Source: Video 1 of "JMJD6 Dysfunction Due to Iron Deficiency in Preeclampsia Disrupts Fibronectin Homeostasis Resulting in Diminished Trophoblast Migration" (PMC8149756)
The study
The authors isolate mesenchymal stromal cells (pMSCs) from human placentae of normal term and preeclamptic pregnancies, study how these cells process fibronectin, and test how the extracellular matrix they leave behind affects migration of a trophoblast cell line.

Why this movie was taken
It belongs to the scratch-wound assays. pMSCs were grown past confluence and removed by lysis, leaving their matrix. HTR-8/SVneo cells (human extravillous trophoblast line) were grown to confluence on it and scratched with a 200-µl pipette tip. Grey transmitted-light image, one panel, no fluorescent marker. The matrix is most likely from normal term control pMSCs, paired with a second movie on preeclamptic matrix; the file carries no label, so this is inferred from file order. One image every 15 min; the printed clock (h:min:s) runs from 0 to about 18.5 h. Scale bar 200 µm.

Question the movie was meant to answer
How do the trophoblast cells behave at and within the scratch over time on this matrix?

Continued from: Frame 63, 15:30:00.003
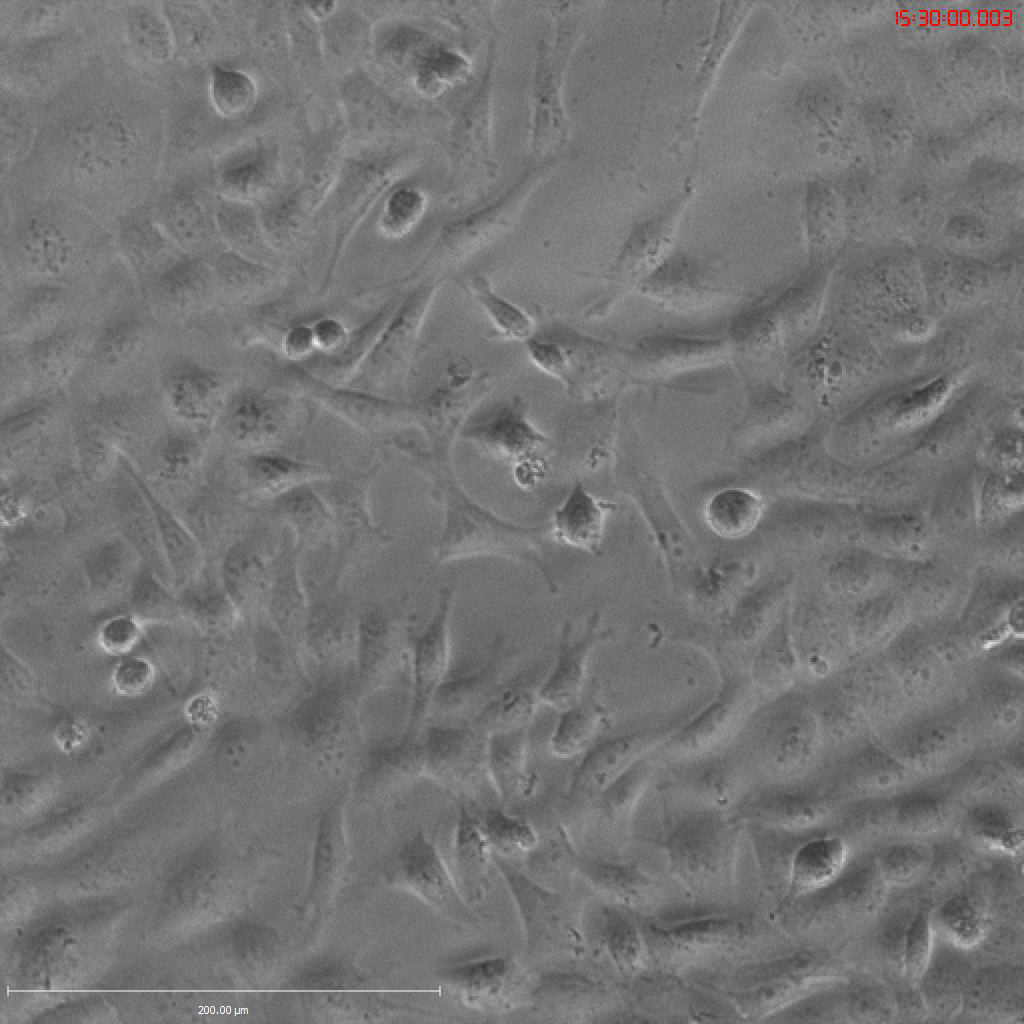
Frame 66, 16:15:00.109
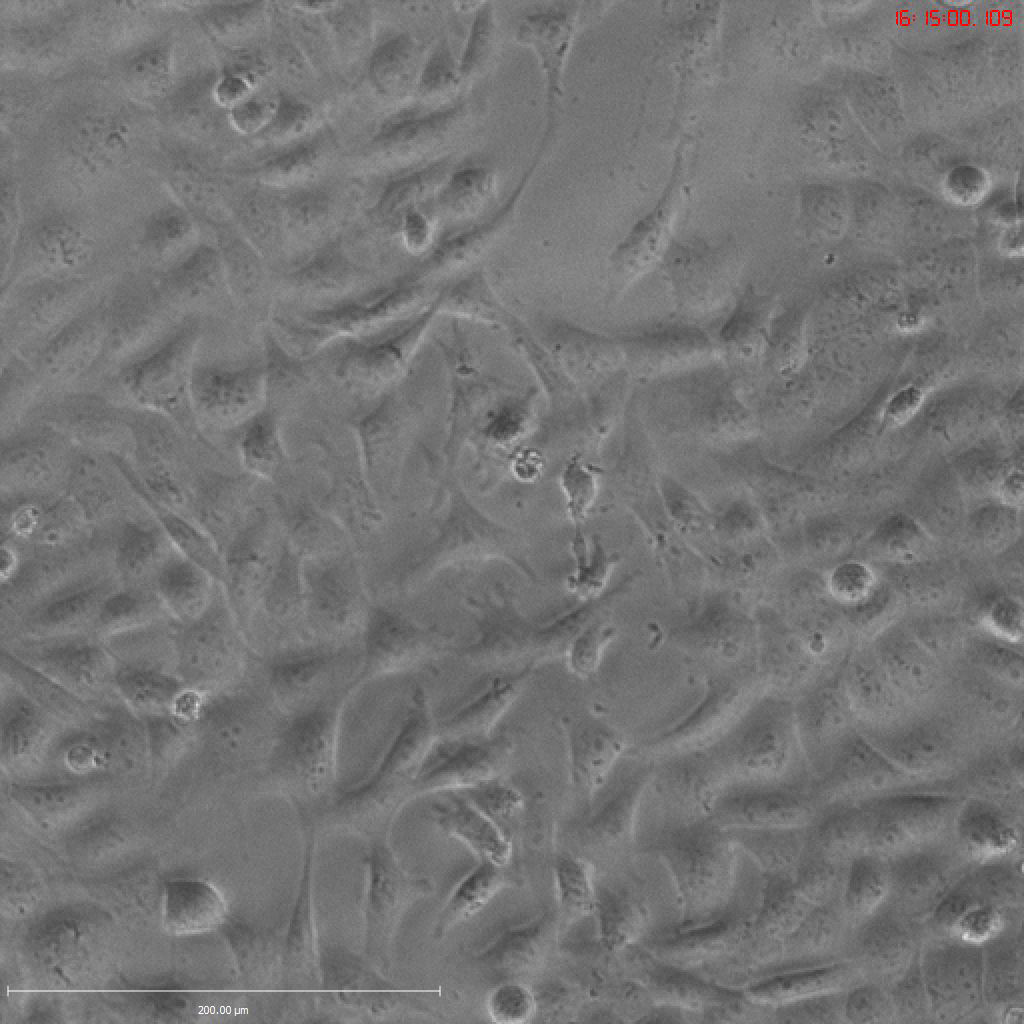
The trophoblasts turn their loose chain into firmer bridges, and division inside the wound helps. The daughter facing the gap touches the loose front by 15:45, closing the last 15 µm, and both ends hold through 16:15. Below, loose-side cells swing into a slanting band that forms a second partial crossing, joined by a compact cell that moves some 35 µm toward it. Pockets remain, though one shrinks as a denser-side cell flattens into it.

The spiky cell near the inert pair rounds, divides by 16:00 and places its daughters about 40 µm apart along the wound. It carries attached debris, again showing that this does not block mitosis. Most other round cells on both sides also divide and begin re-spreading, while new ones appear.

Higher up, the gap stays near 60 µm: the loose-side spindle thins into a long tether. Behind the lower loose front, a flat cell contracts into a compact body beside apparently bare substrate, so local cover can still be lost, perhaps before mitosis.

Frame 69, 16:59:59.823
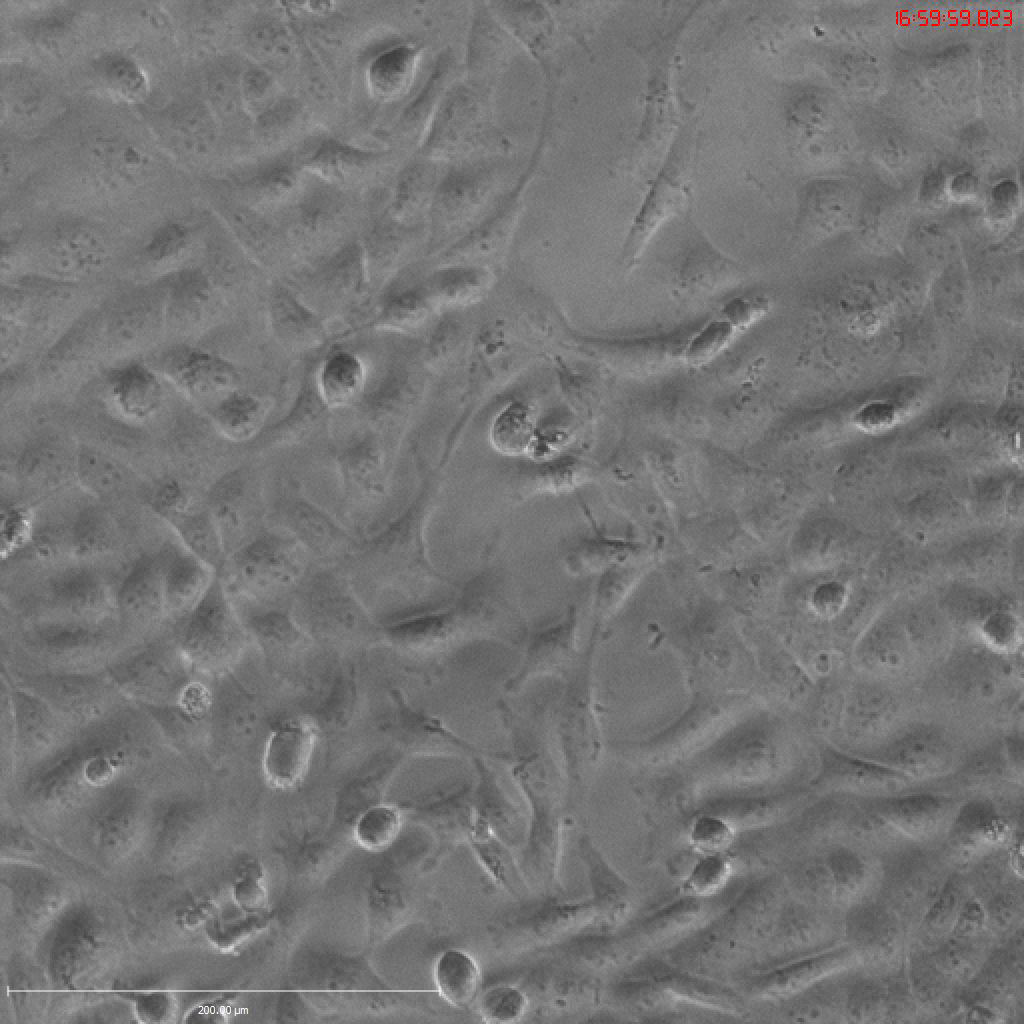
The trophoblasts lose some cover inside the wound as their edge cells contract, though the upper bridge holds. It survives even as the cell at its denser-side base rounds up by 16:45 and divides by 17:00, so neighbouring adhesions probably carry the load. Below it, the taut triangular cell withdraws toward the loose side by 16:30, opening a pocket about 60-70 µm across. The bridges called firmer at 16:15 therefore remain locally fragile.

The debris-carrying daughters separate further, with a thin thread still visible between them, perhaps a retraction fibre or unresolved midbody. The upper one pulls in beside the inert pair, which again moves passively.

Behind the lower loose front, the compact cell was indeed rounding, probably for mitosis. It becomes many-lobed by 17:00; blebbing cytokinesis, irregular division or apoptosis could explain this. A flat neighbour contracts in the same way and becomes barrel-shaped. Denser-side round cells divide, while more cells round on the loose side. Higher up, the gap stays near 50-60 µm.

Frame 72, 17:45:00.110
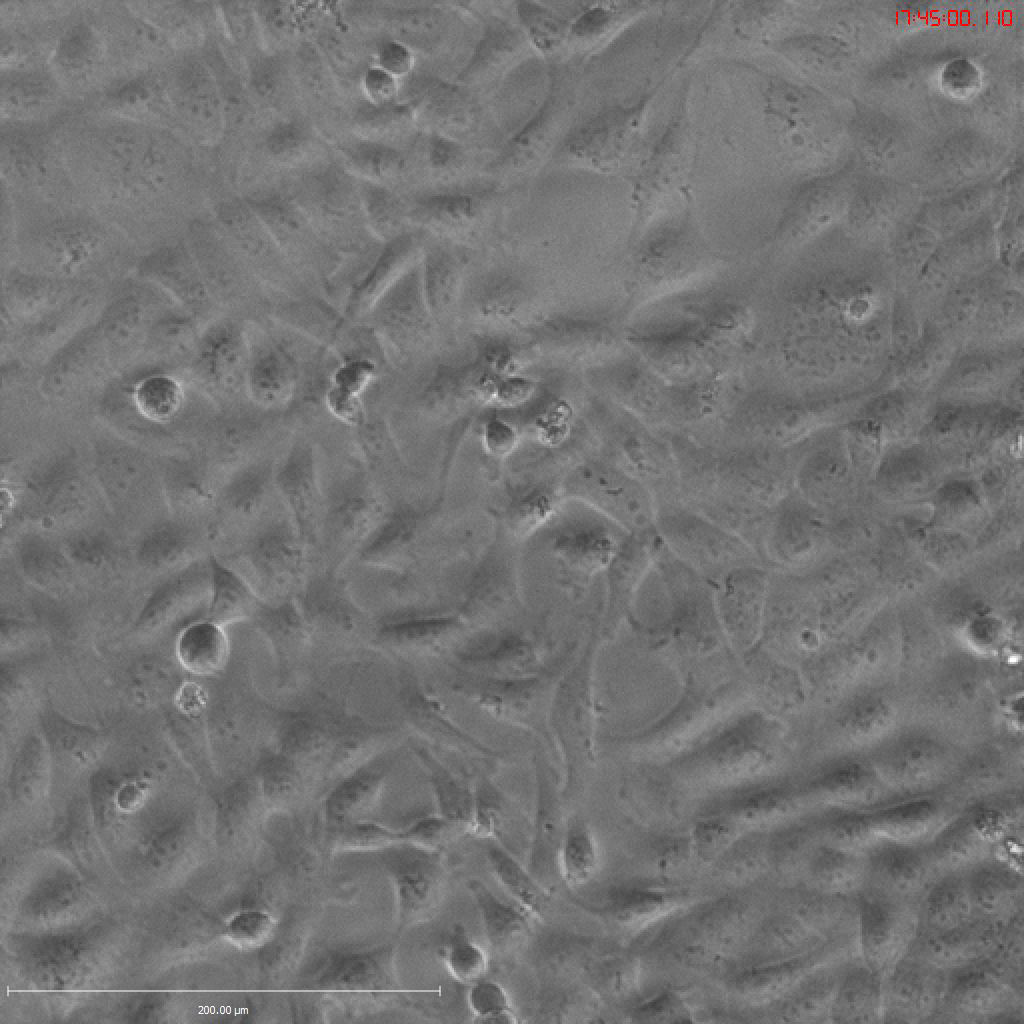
The trophoblasts regain cover and keep dividing, though the wound still holds pockets. The upper bridge thickens as the daughters at its denser-side base re-spread by 17:30. Above it, two denser-side spindle cells broaden; one reaches or nearly reaches the loose side, leaving a pocket of about 50 µm below and open substrate behind. In the pocket opened earlier, the lower debris-carrying daughter flattens from one side while the loose-side edge returns from the other.

Behind the lower loose front, the barrel-shaped cell divides by 17:15 and its daughters are largely flat by 17:45, so its contraction was mitotic. The many-lobed mass condenses into a smoother oval body, favouring irregular or blebbing division over apoptosis, though its fragments' fate is unclear.

Beside the granular inert pair, now a single cluster, the dark living cell that has dragged it since about 13:00 rounds by 17:00 and divides by 17:30. The cluster takes no part in this, so a dividing cell can carry an attached remnant through mitosis. Other round cells divide, and a triangular loose-side cell rounds by 17:15, probably for mitosis.

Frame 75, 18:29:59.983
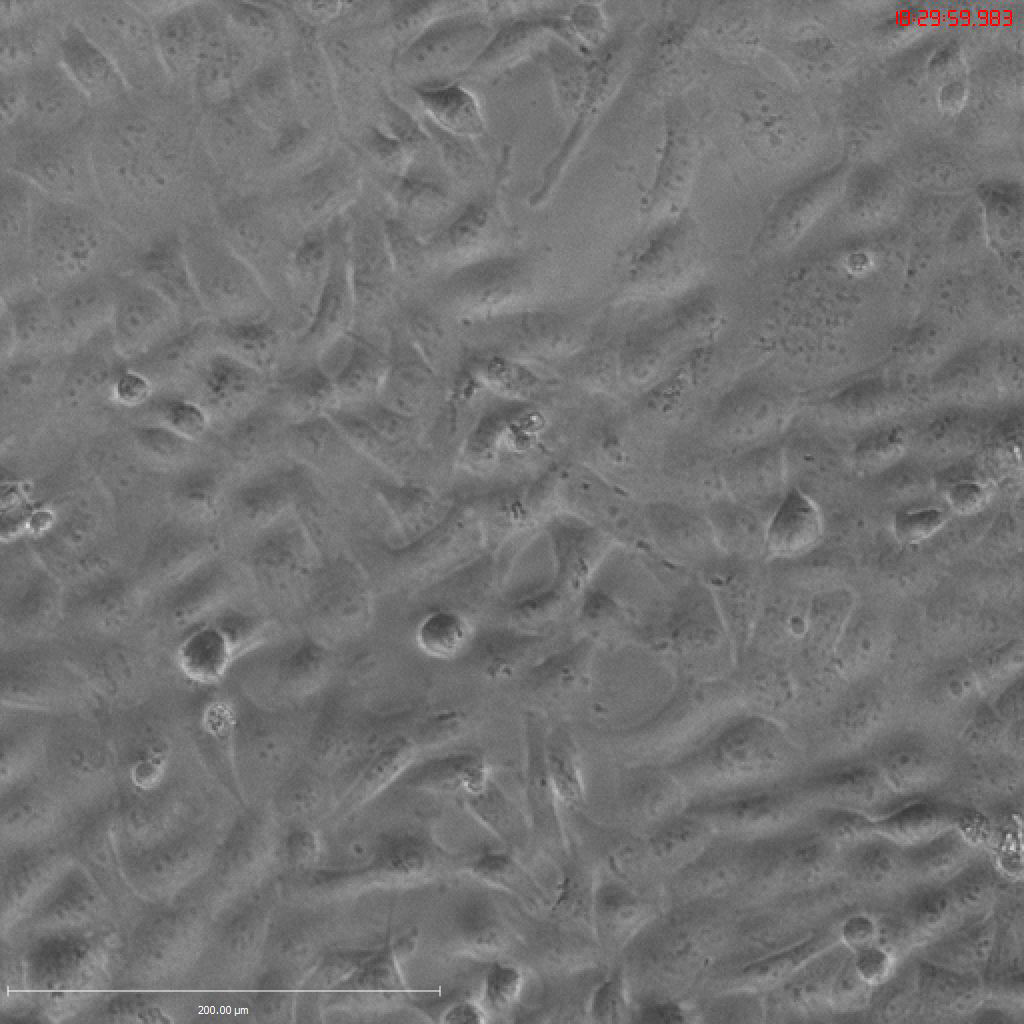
The trophoblasts end the recording with a mostly populated but unsealed wound. Cover at mid-height and below is nearly continuous, with the lower pocket still about 35-40 µm across. Higher up, cells from the bridge spread upward, but a denser-side cell thins into a narrow spindle by 18:30 and leaves about 50 µm open. Substrate behind it is also still bare, so weak directional persistence and cohesion, rather than lack of motility, seem to delay sealing.

Division continues. Four round cells become pairs by 18:00-18:15, while earlier daughters flatten. The large round loose-side cell has stayed undivided since 17:15, at least 75 minutes, still held by thin processes; it may be delayed in mitosis, since most cells here cleave within 15-45 minutes of rounding. A mid-wound cell rounds abruptly by 18:30. The smooth oval body left from the many-lobed mass flattens into the layer by 18:00, further evidence that it was alive.

Daughters beside the granular body flatten by 18:15, and it shifts with one of them, supporting passive transport of a remnant by living neighbours.

This matrix thus permits migration and proliferation together; its specific effect needs the comparison movie.

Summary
HTR-8/SVneo trophoblasts close a wound by crawling on stromal matrix, presumably through integrin adhesion and actin protrusion (neither is labelled), while division adds cells. At 0 h they flanked a gap of about 370-400 µm. Until about 2.5 h many edge cells were round; most re-spread by 3-5 h. One margin then advanced as a fairly continuous band. The other stayed looser, its cells moving singly, turning back or sliding along the wound. Clear mitoses began at about 3 h and were frequent from about 5 h, and the mid-height gap fell to 200-220 µm by 7.5 h and 180 µm by 9 h.

Advance resumed from about 10 h, leaving 20-140 µm at 12:15. A cell that apparently crossed at mid-height at about 13:00 made the first contact, but had let go by 14:00. A second contact, lower down, formed at 13:30 and held. A lasting mid-height chain followed by 15:30 and filled in, although contraction reopened pockets near 17:00. By 18:30 the wound was mostly populated but unsealed.

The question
On this matrix the trophoblasts enter the scratch from both sides, divide at its edges and inside it, and nearly fill it within 18.5 h. They behave as a loosely connected population: contacts form and break, leaders reverse, and gaps reopen. The movie answers the behavioural question clearly for this one field: open gap at 0 h, about half closed at 9 h, near contact at 12:15, bridged low down from 13:30 and at mid-height by 15:30, and mostly covered at 18:30. It answers only partly what the matrix contributes. There is no comparison within the movie, the matrix is inferred to be normal term, and migration is not separated from proliferation, for example by blocking division.

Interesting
1. The steadier margin advanced over the half of the wound strewn with fragments, while the looser one faced cleaner substrate. The tip may have stripped matrix unevenly, though cell density could also differ. The asymmetry is fairly clear in early and middle frames; the cause is a guess. Staining fibronectin after scratching, or using a removable barrier, would test it.

2. Mitosis at the edge usually paused or reversed local advance for under an hour, then daughters re-spread. Some pairs lay along the wound; one daughter from 15:00 pointed across and completed a bridge by 15:45. Division axis may affect closure. I am confident about the pauses, not the axis. Tracking with a DNA marker, with and without a division blocker, would test both.

3. Three cells became many-lobed, at 9:30, 14:00 and 17:00. The first separated into two bodies within 15 minutes, the second ended as flat cells by 15:00, and the third smoothed and flattened by 18:00. Irregular or blebbing division seems likelier than apoptosis, with moderate confidence; whether chromosomes segregated normally cannot be seen. Live tubulin and histone markers plus a caspase reporter would distinguish them.

